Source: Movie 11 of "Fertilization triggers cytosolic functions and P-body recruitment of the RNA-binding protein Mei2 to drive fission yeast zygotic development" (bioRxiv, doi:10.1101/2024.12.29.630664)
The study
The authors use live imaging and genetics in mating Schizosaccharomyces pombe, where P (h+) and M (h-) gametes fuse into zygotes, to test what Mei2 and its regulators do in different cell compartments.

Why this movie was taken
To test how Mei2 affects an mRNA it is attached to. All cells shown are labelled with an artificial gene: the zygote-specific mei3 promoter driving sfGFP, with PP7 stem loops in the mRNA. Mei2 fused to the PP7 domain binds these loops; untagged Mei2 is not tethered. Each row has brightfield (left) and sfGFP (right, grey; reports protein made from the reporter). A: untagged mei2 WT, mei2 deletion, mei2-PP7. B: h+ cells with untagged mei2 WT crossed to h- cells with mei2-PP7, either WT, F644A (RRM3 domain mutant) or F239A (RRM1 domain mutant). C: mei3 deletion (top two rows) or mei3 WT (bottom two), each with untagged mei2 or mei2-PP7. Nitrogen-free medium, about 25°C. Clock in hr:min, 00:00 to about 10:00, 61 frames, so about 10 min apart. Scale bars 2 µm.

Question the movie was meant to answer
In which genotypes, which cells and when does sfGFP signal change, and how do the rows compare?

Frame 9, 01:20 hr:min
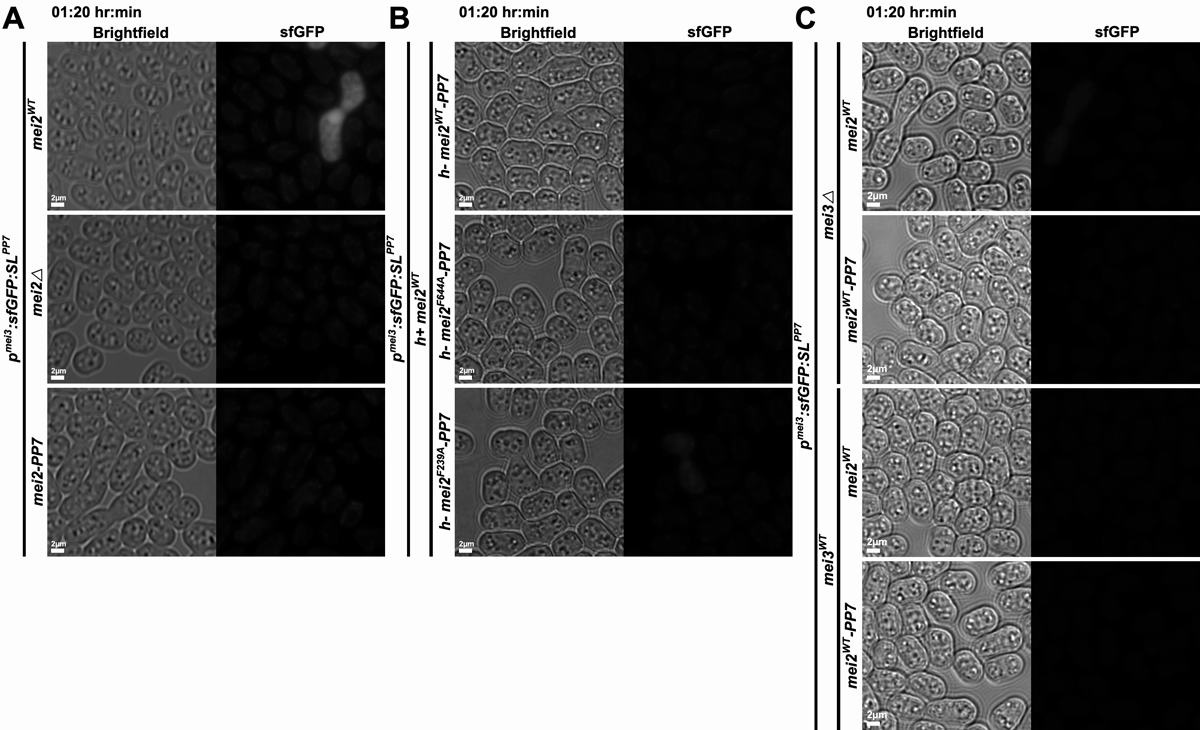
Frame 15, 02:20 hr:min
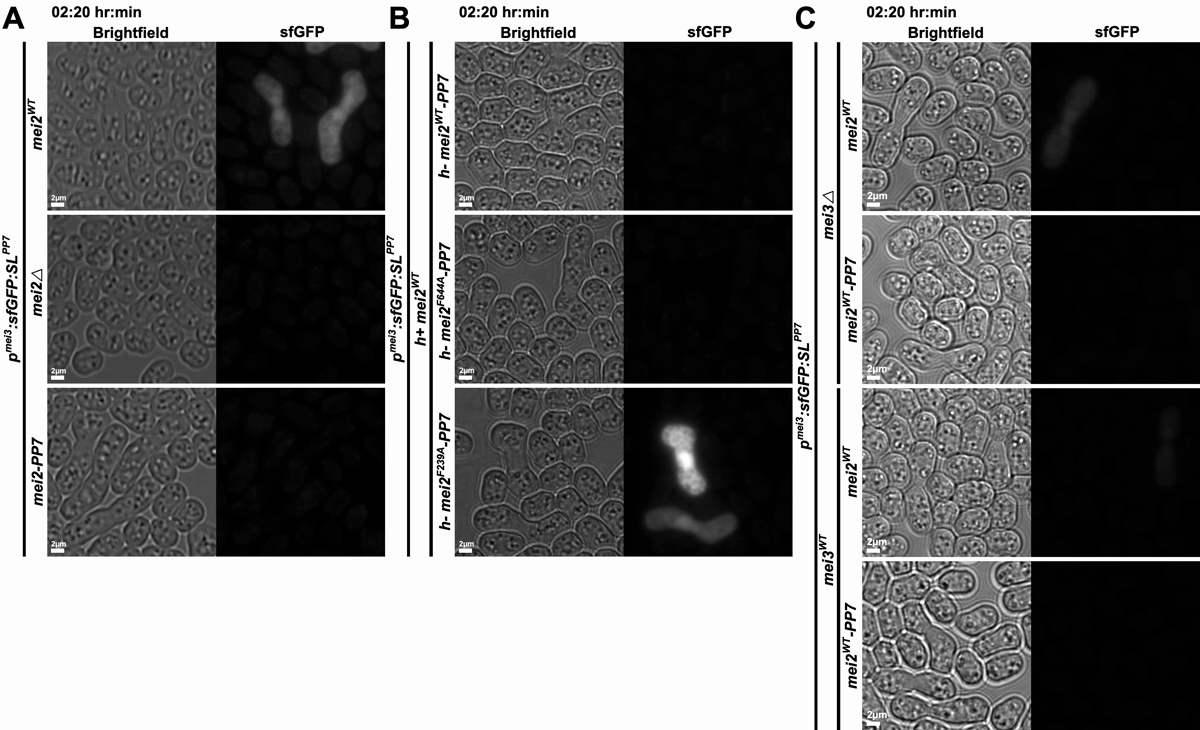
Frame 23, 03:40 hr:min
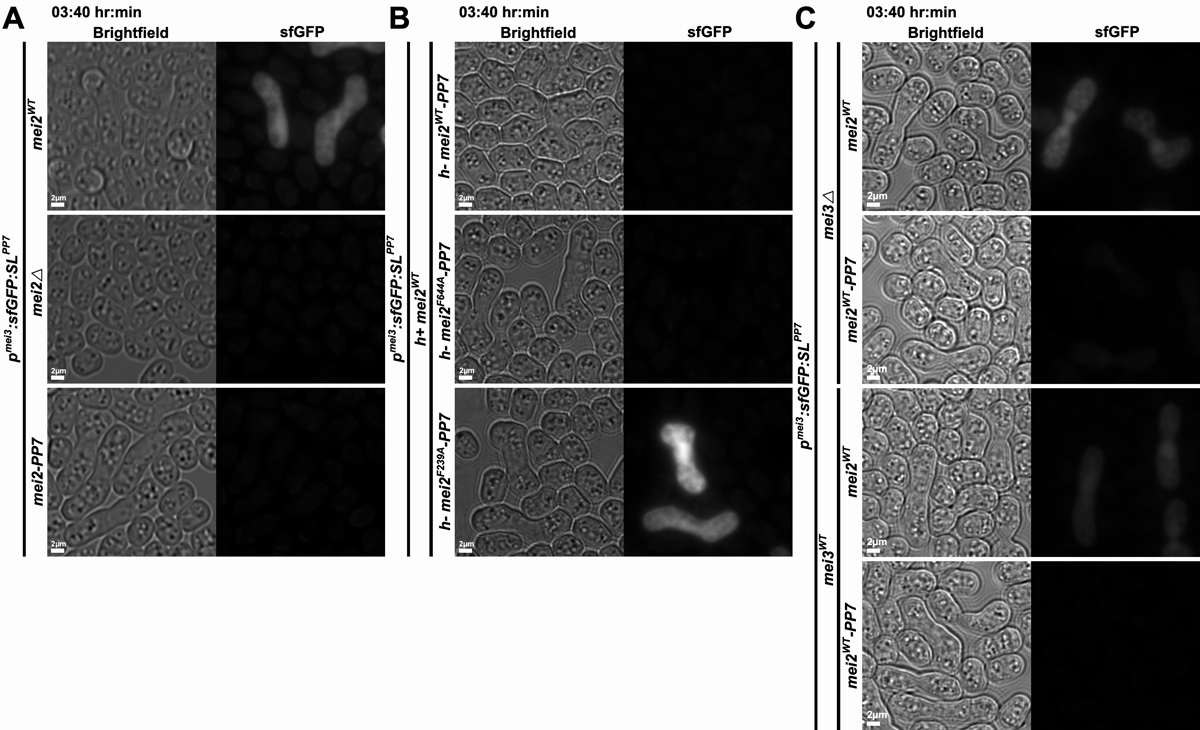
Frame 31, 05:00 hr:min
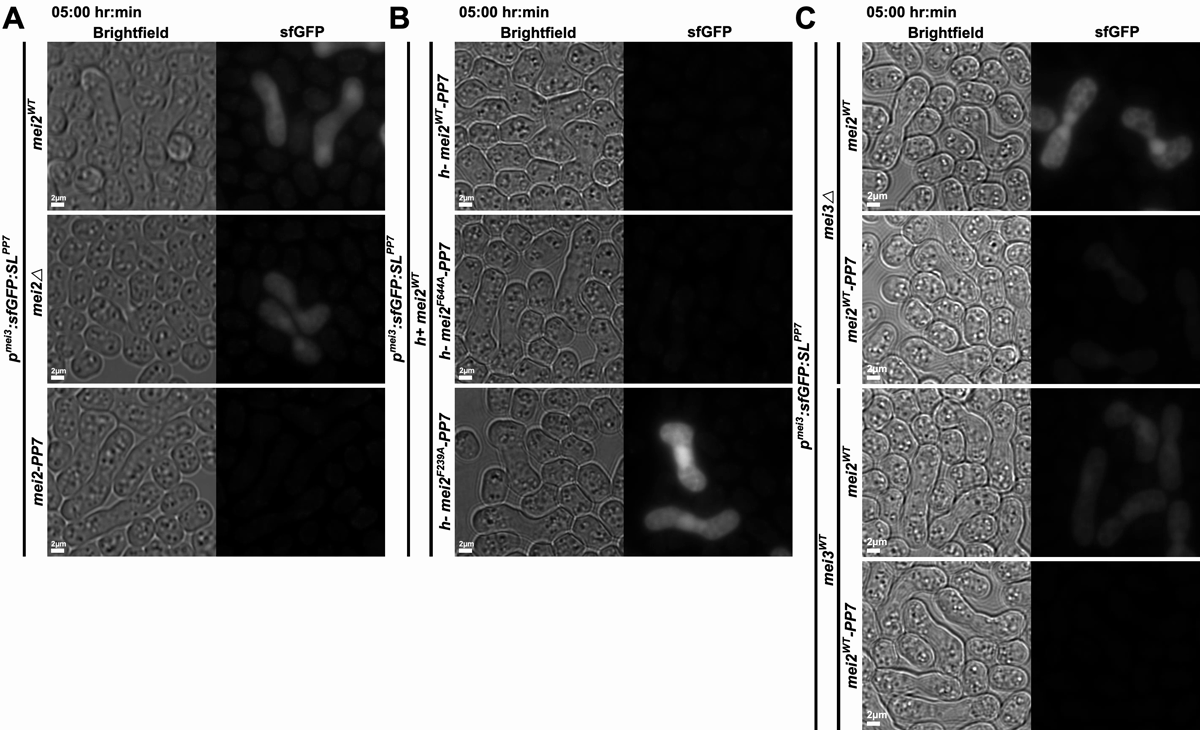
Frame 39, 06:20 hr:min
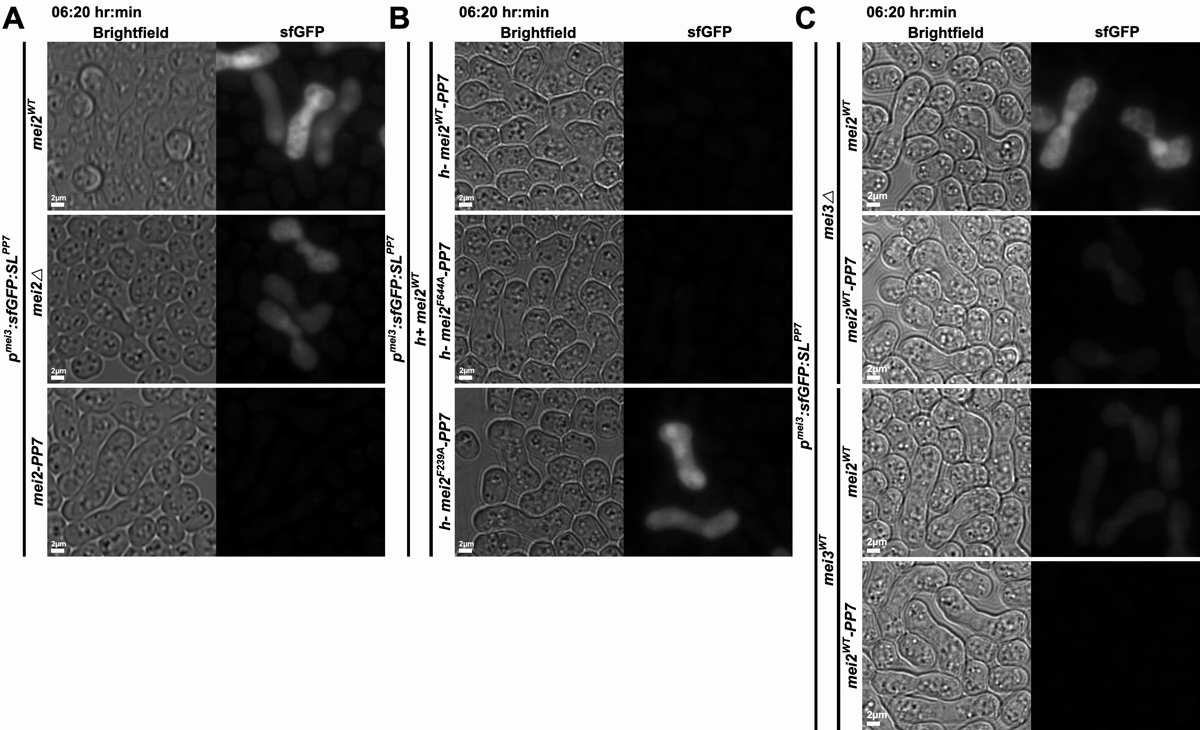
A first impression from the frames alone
The mei3 promoter behaves as a short, self-limiting pulse with Mei3 and a slow, hours-long ramp without it. Frames: mei3 WT zygotes reach a low peak within about half an hour and then fade. Mei3 deletion zygotes start faint (01:00 and about 02:40), keep brightening for hours and end much brighter. Known: Pi-Mi drives mei3, and Mei3 inhibits Pat1 to release Mei2. Inference: Mei3, freed Mei2 or meiotic entry both sharpens and ends mei3-promoter output, so the switch may be a pulse rather than a latch. The reporter is untethered here, so this is a different effect from PP7 repression. Bleaching alone is unlikely, because both rows are imaged on the same schedule and only one fades.

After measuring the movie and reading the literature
Without Mei3, zygote reporter rises for hours
After two yeast cells fuse, a fluorescent reporter driven by the mei3 gene's control region reaches similar brightness in the first hour with or without the Mei3 protein, but in 4 of 4 measured normal zygotes it then fades, while in 3 of 3 measured zygotes lacking Mei3 it keeps rising for at least five hours.

The cause is untested here. No cell-cycle marker, Pi, Mi or Ste11 readout, or mRNA time course accompanies this reporter in mei3 deletion, and none can be recovered from the movies.

The reporter, driven by the mei3 promoter, makes sfGFP after P and M gametes fuse. The first reader proposed a short pulse with Mei3 and a slow ramp without it. The contrast is real. In panel C, 4 of 4 scored mei3+ zygotes reach 21-32 units an hour after onset, peak at 40-100 min and end at 0.34-0.52 of the peak. In mei3 deletion, 3 of 3 scorable zygotes reach 24-29 at one hour and 84-92 at five hours. Two corrections: by one hour the genotypes overlap, so the mutant is not markedly slow at the start; and 2 of 3 mutant zygotes are flat from five to seven hours, so an endless rise is not shown. Frames 22-25 of the mei3+ row were interpolated for focus loss.

The source paper already plots this: Fig. S8E (n=15) shows early overlap, then decline in mei3+ and continued rise in mei3 deletion. The text mentions only increased translation.

In the mei2-deletion row, where Mei3 is present, two neighbouring zygotes turn on within 10-20 min of each other. One fades to two thirds of its peak; the other climbs, in two phases, and is at its maximum at the end. Shared light means bleaching cannot be the whole cause of that difference. PMC7815208 found that mei3-deletion zygotes remain in G1, while mei2-deletion zygotes split between passing S-phase (50%), G1 arrest (37%) and lysis; it notes that CDK activity inhibits Ste11.

My inference, about 50%: production lasts while the zygote stays in mating-permissive G1, and Mei3 and Mei2 end it by moving the zygote on. The mean of Mei2-F239A-PP7 zygotes, an allele reported unable to sporulate, also fades, so finishing meiosis seems unnecessary. Against it: the mei2-deletion mean starts lower than wild type and stays below it (Fig. 7E), so Mei2 loss does more than delay shut-off; mutant output flattens after five hours; and Mei2 is reported to damp pheromone response independently of cycle stage. SMS zygotes without Mei3 rise and fall, but that product has its own turnover. Greater translation or mRNA stability remains open, since smFISH in Fig. S8C omits mei3 deletion. A brief input also does not argue against a latch downstream.

What remains possibly new is the mei2-deletion divergence, 1 fading and 1 ramping of 2 zygotes in one field: a lead, not a result.

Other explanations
1) Translation or mRNA stability, not promoter activity (about 20%): the authors word it as increased translation; the reporter is protein and smFISH in Fig. S8C omits mei3 deletion, so nothing shown separates these. 2) Freed Mei2 acts directly on the pathway or reporter, without the cell cycle (about 15%): for, its reported cycle-independent damping of pheromone response; against, 1 of 2 mei2-deletion zygotes still fades. 3) Refertilisation, growth or continued provisioning of arrested zygotes (about 5%): one mei3-deletion zygote swells at one end; no third fusion seen in the 3 measured. 4) Imaging, bleaching or strain construction (about 5%): opposite trends in 2 neighbouring mei2-deletion zygotes under the same light argue against bleaching as the whole cause there; similar early output argues against copy number; bleaching probably contributes to the fade. Illumination equality between the two panel C rows was not verifiable. 5) Mei3 acts directly on its own promoter (about 5%): allowed by panel C; less favoured because 1 of 2 mei2-deletion zygotes, which carry mei3, keeps ramping.

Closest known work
Nearest: PMC7815208 (opened). Same group and mutants; Mei3 drives G1 exit independently of Mei2, mei3-deletion zygotes arrest in G1, mei2-deletion zygotes split, CDK activity blocks mating. Differs: in the passages read I found no mei3-promoter time course in these mutants. Left as new: only the divergence of mei3-promoter output between 2 mei2-deletion zygotes. PMC5760542 (opened): models Ste11-Mat1-Pm-Mei3-Pat1 as a loop making entry irreversible with sustained Ste11 and Mei3 synthesis; the fade here fits sustained synthesis poorly, but stable commitment need not require it. PMC13342872 (opened): deleting one mei3 copy delays S-phase by 35 min and allows 38% more Rec8-sfGFP made by S-phase; same idea, different promoter. PMC3228818 (search opening only): Mei2-linked promotion of ste11 transcription, opposite in sign. The 2018 Pi-Mi paper was not found in the search and not read.

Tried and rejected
Whole-row bleaching for panel A mei2 deletion (2 neighbouring zygotes go opposite ways). Saturation and repeated frames (none). Defocus in mei3 WT frames 22-25 producing a false early peak: interpolated, peak times then 40-100 min after onset. Cross-panel brightness comparison dropped. First other-movie traces picked up white borders and were redone. B_F239A z1 disc was at a cell edge and is not used. mei3-deletion z4 signal before about 8 h precedes its fusion and is likely neighbour glow. In a check 'A_mei2D z1' and 'z2' are two ends of one zygote, and are counted as one. Withdrawn from the first draft: the title 'never stop', because 2 of 3 mei3-deletion zygotes are flat between 5 and 7 h after onset.

